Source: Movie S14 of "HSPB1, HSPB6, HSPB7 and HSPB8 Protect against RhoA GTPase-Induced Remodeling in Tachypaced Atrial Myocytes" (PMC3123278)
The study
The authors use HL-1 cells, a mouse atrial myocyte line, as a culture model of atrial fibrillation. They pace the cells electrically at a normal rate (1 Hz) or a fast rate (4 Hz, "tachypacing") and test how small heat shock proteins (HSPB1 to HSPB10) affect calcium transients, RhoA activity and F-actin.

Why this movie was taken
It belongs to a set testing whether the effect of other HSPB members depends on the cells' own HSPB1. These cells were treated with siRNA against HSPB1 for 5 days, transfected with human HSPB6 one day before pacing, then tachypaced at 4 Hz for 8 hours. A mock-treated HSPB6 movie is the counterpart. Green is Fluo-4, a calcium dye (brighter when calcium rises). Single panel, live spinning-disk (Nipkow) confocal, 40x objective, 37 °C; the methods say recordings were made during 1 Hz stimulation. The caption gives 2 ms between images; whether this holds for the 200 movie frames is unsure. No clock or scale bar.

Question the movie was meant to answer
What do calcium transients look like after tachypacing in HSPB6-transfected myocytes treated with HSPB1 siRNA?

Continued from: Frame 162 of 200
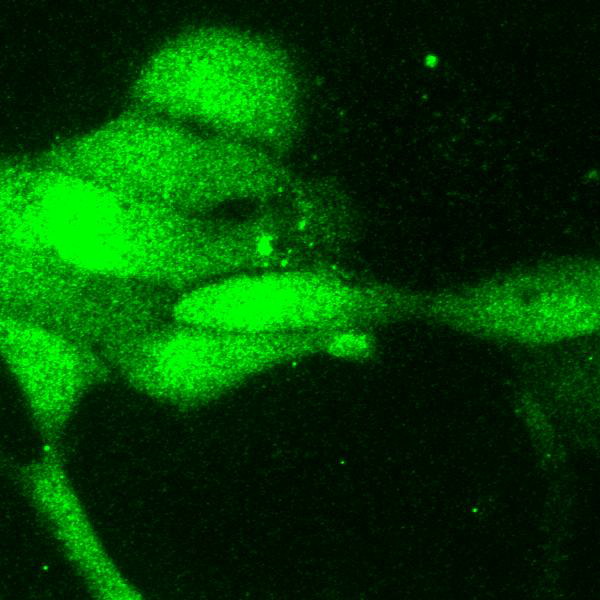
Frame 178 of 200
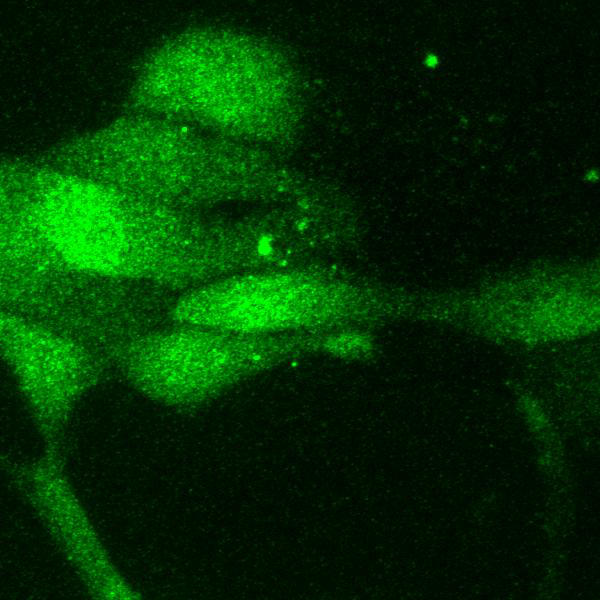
The myocytes complete most of their sixth recovery, with calcium removal outpacing release and leak across the island. Fluo-4 falls steadily from frame 162 to about 173 and then levels off in the cell bodies, thin process, knob and neck. The lifts at frames 164, 168, 172 and 176 occur everywhere and repeat every four frames, so they are imaging flicker rather than new release. No cell fires on its own, and no seventh upstroke has begun; the roughly 30-frame spacing would place it shortly after frame 178.

Probable nuclei now drain too: the spindle's centre and the brightest oval leave saturation. The cell below the spindle looks more uniform because it is dimmer, but its centre is still well over one and a half times as bright as its cytoplasm, the resting pattern rather than an even one. Slow nuclear clearance, thickness or dye could all keep that difference.

The slit is slightly larger than at the peak, consistent with relaxation; the neck looks longer and more diffuse mainly because its calcium has fallen. The elongated cell's dark spot fades from view only because its surroundings are dim.

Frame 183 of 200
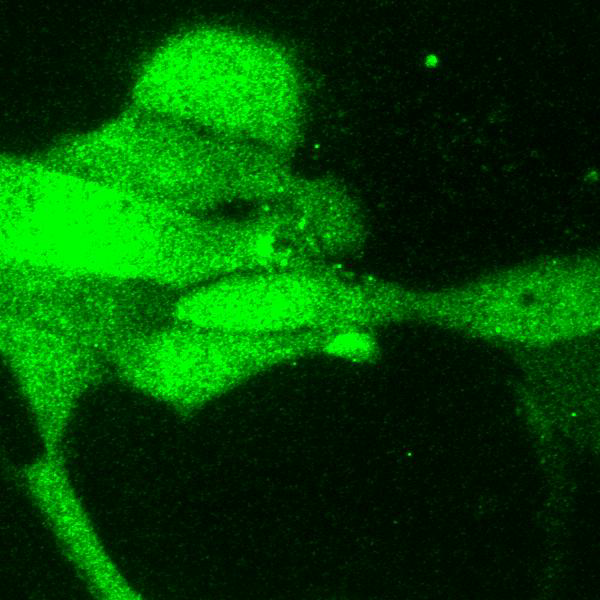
The myocytes fire a seventh time, again close to 30 frames after the previous upstroke, so seven evenly spaced releases fit one-to-one capture and reliable sarcoplasmic reticulum refilling. The small lift at frame 180 is within flicker, but at 181 the brightest cell's cytoplasm rises around its oval. By 182-183 Fluo-4 climbs in every cell body, the thin process and the neck, and the knob approaches saturation. No front crosses the island.

The tapered and elongated cells become more even as their cytoplasm brightens, again fitting a cytosolic rise ahead of the nucleus.

The edge lobe regains its outline at 182 and the slit is slightly smaller by 183, so a small contraction probably accompanies release. The slit also looked short at 179, before the rise, so it is a rough gauge of shortening.

The strip beside the flat cell keeps nearly the same brightness while that cell's cytoplasm more than doubles on each beat, so it loses contrast without dimming. Masking is enough to explain it; no movement out of focus is needed.

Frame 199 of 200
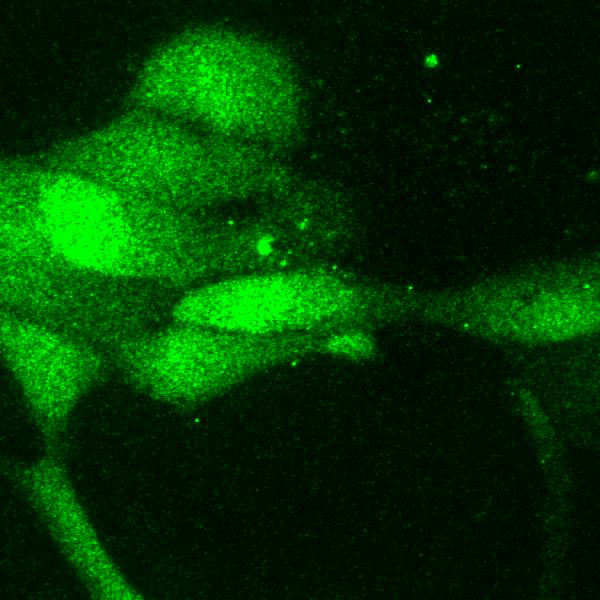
The myocytes peak a seventh time and return to net calcium removal, completing most of this transient's fall before the movie ends. Fluo-4 is highest near frame 185 and then declines steadily in every cell; the bumps at frames 188, 192 and 196 occur everywhere and are imaging flicker. The edge lobe is already fading by frame 186, ahead of its larger neighbours, and has lost most of its rise by 190, so its removal is again faster.

By frame 199 the elongated cell has a bright oval within dim cytoplasm, and the dark spot lies at that oval's edge. If the oval is the nucleus, a vacuole fits. The slit enlarges slightly, consistent with relaxation, and the strip beside the flat cell is unmasked.

Across seven beats, these HSPB6-transfected, HSPB1-siRNA-treated cells keep regular, synchronous release and removal after tachypacing, with nearly equal peaks in cytoplasm that does not saturate. Amplitude is hidden only in the saturated regions. Whether HSPB6 is responsible cannot be judged from this field alone; HSPB1 knockdown itself is not shown here.

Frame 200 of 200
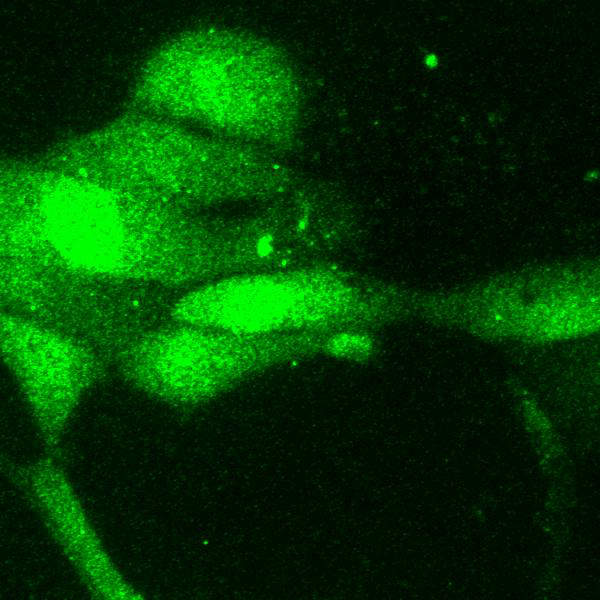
The myocytes show no eighth release in this last frame; they are still clearing the seventh. Fluo-4 looks somewhat higher in every cell, but the gain is about the same in the thin process, the flat cell and the spot outside the cells, and it matches the regular flicker that lifts the whole field every four frames. Allowing for that flicker, calcium is still falling slightly. Regular pacing would put the next upstroke near frame 211, well after the movie ends.

The probable nuclei look stronger because the brighter phase pushes the brightest oval and the spindle's centre back toward saturation, not because their calcium has risen. The slit stays large and the strip beside the flat cell remains visible, so there is no sign of contraction either.

Small specks that appear to change place are mostly one-frame noise, seen throughout the movie. The elongated cell's dark spot is clear again beside its bright centre, supporting a lasting dye-excluding structure, possibly a vacuole. The conclusion of seven regular beats stands.

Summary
These HL-1 atrial myocytes work as a paced calcium-release system. Each depolarisation probably opens L-type channels, the entering calcium triggers sarcoplasmic reticulum release through ryanodine receptors, and SERCA and the sodium-calcium exchanger then clear the cytosol. Fluo-4 shows the calcium but not which proteins move it.

The cells rest at frame 1, then release calcium seven times; the rises pass halfway near frames 2, 32, 62, 92, 122, 152 and 182, 30 frames apart. If pacing was 1 Hz, one frame is about 33 ms and the movie lasts about 6.6 s; 2 ms per frame would imply an implausible 17 Hz. Calcium rises throughout the island with no visible wavefront, peaks about four frames after the rise begins (about 130 ms), falls halfway in about seven more (about 240 ms) and is near rest by 20-25. Synchrony could come from field stimulation, gap junctions or both. Puncta and the gap between cells shift very slightly during release and recover, suggesting a small contraction. A regular flicker lifts the whole field every four frames, also outside the cells; it explains the small rebounds and the brighter frame 200, which is not an eighth beat.

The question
After tachypacing, HSPB6-transfected, HSPB1-siRNA-treated myocytes still produce regular, near-synchronous transients, with a fast rise and slower fall. Every clearly visible cell takes part, and I saw no missed or spontaneous beat. Frames 1-5, 61-65, 91-95, 121-125, 151-155 and 181-185 show the rises; frames 13, 105, 142, 178 and 199 show the recovery. In regions that do not saturate, the seven peaks are nearly equal, with no alternation.

Unsaturated cytoplasm rises about 2.2-fold. The same measure gives about 1.7 in the mock-treated HSPB6 movie (S13), 1.5 in untransfected tachypaced cells (S2) and 2.9 after normal pacing (S1). This field therefore gives no sign that HSPB1 siRNA abolished the HSPB6 transient, and its value lies between the tachypaced and normally paced fields. That is only suggestive: each value is one field with its own dye loading and display scaling, saturated regions are left out, and neither the knockdown nor which cells carry HSPB6 is visible. Many fields and a knockdown check would be needed to say HSPB6 protects without HSPB1.

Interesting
1. Probable nuclei lag the cytosol. In the elongated cell the centre rises about half a frame later than the edge and stays up longer (about 12 against 9 frames at half height); the tapered cell becomes more even on upstrokes and centre-bright during decay (frames 94-105). The same delay and slower decay are known in rat ventricular myocytes [PMC6373492]. Slow exchange across the nuclear envelope could prolong calcium exposure of nuclear enzymes that control transcription. Confidence is moderate, without a nuclear stain. Unsaturated line scans with a nuclear stain and a nucleus-targeted calcium sensor would test it.

2. The edge lobe's transient is brief, about six frames at half height against ten for the island, on all seven beats (for example frames 126-127, 156-159, 186-190). Its proportional rise is large, so a weak release is unlikely; faster removal or a higher surface-to-volume ratio could explain it. Confidence in the difference is high, in its cause low. Ratiometric calcium imaging, with SERCA or exchanger inhibition, would separate these.

3. Some shortening seems to survive tachypacing. Puncta near the lobe shift by less than their own width during each rise and are back within about 8-10 frames, while the outside spot stays still. The contractile scaffold may remain partly functional. Confidence is moderate that movement is real, low about its size and timing relative to calcium. Tracking membrane and actin markers, with and without a myosin inhibitor, would test it.

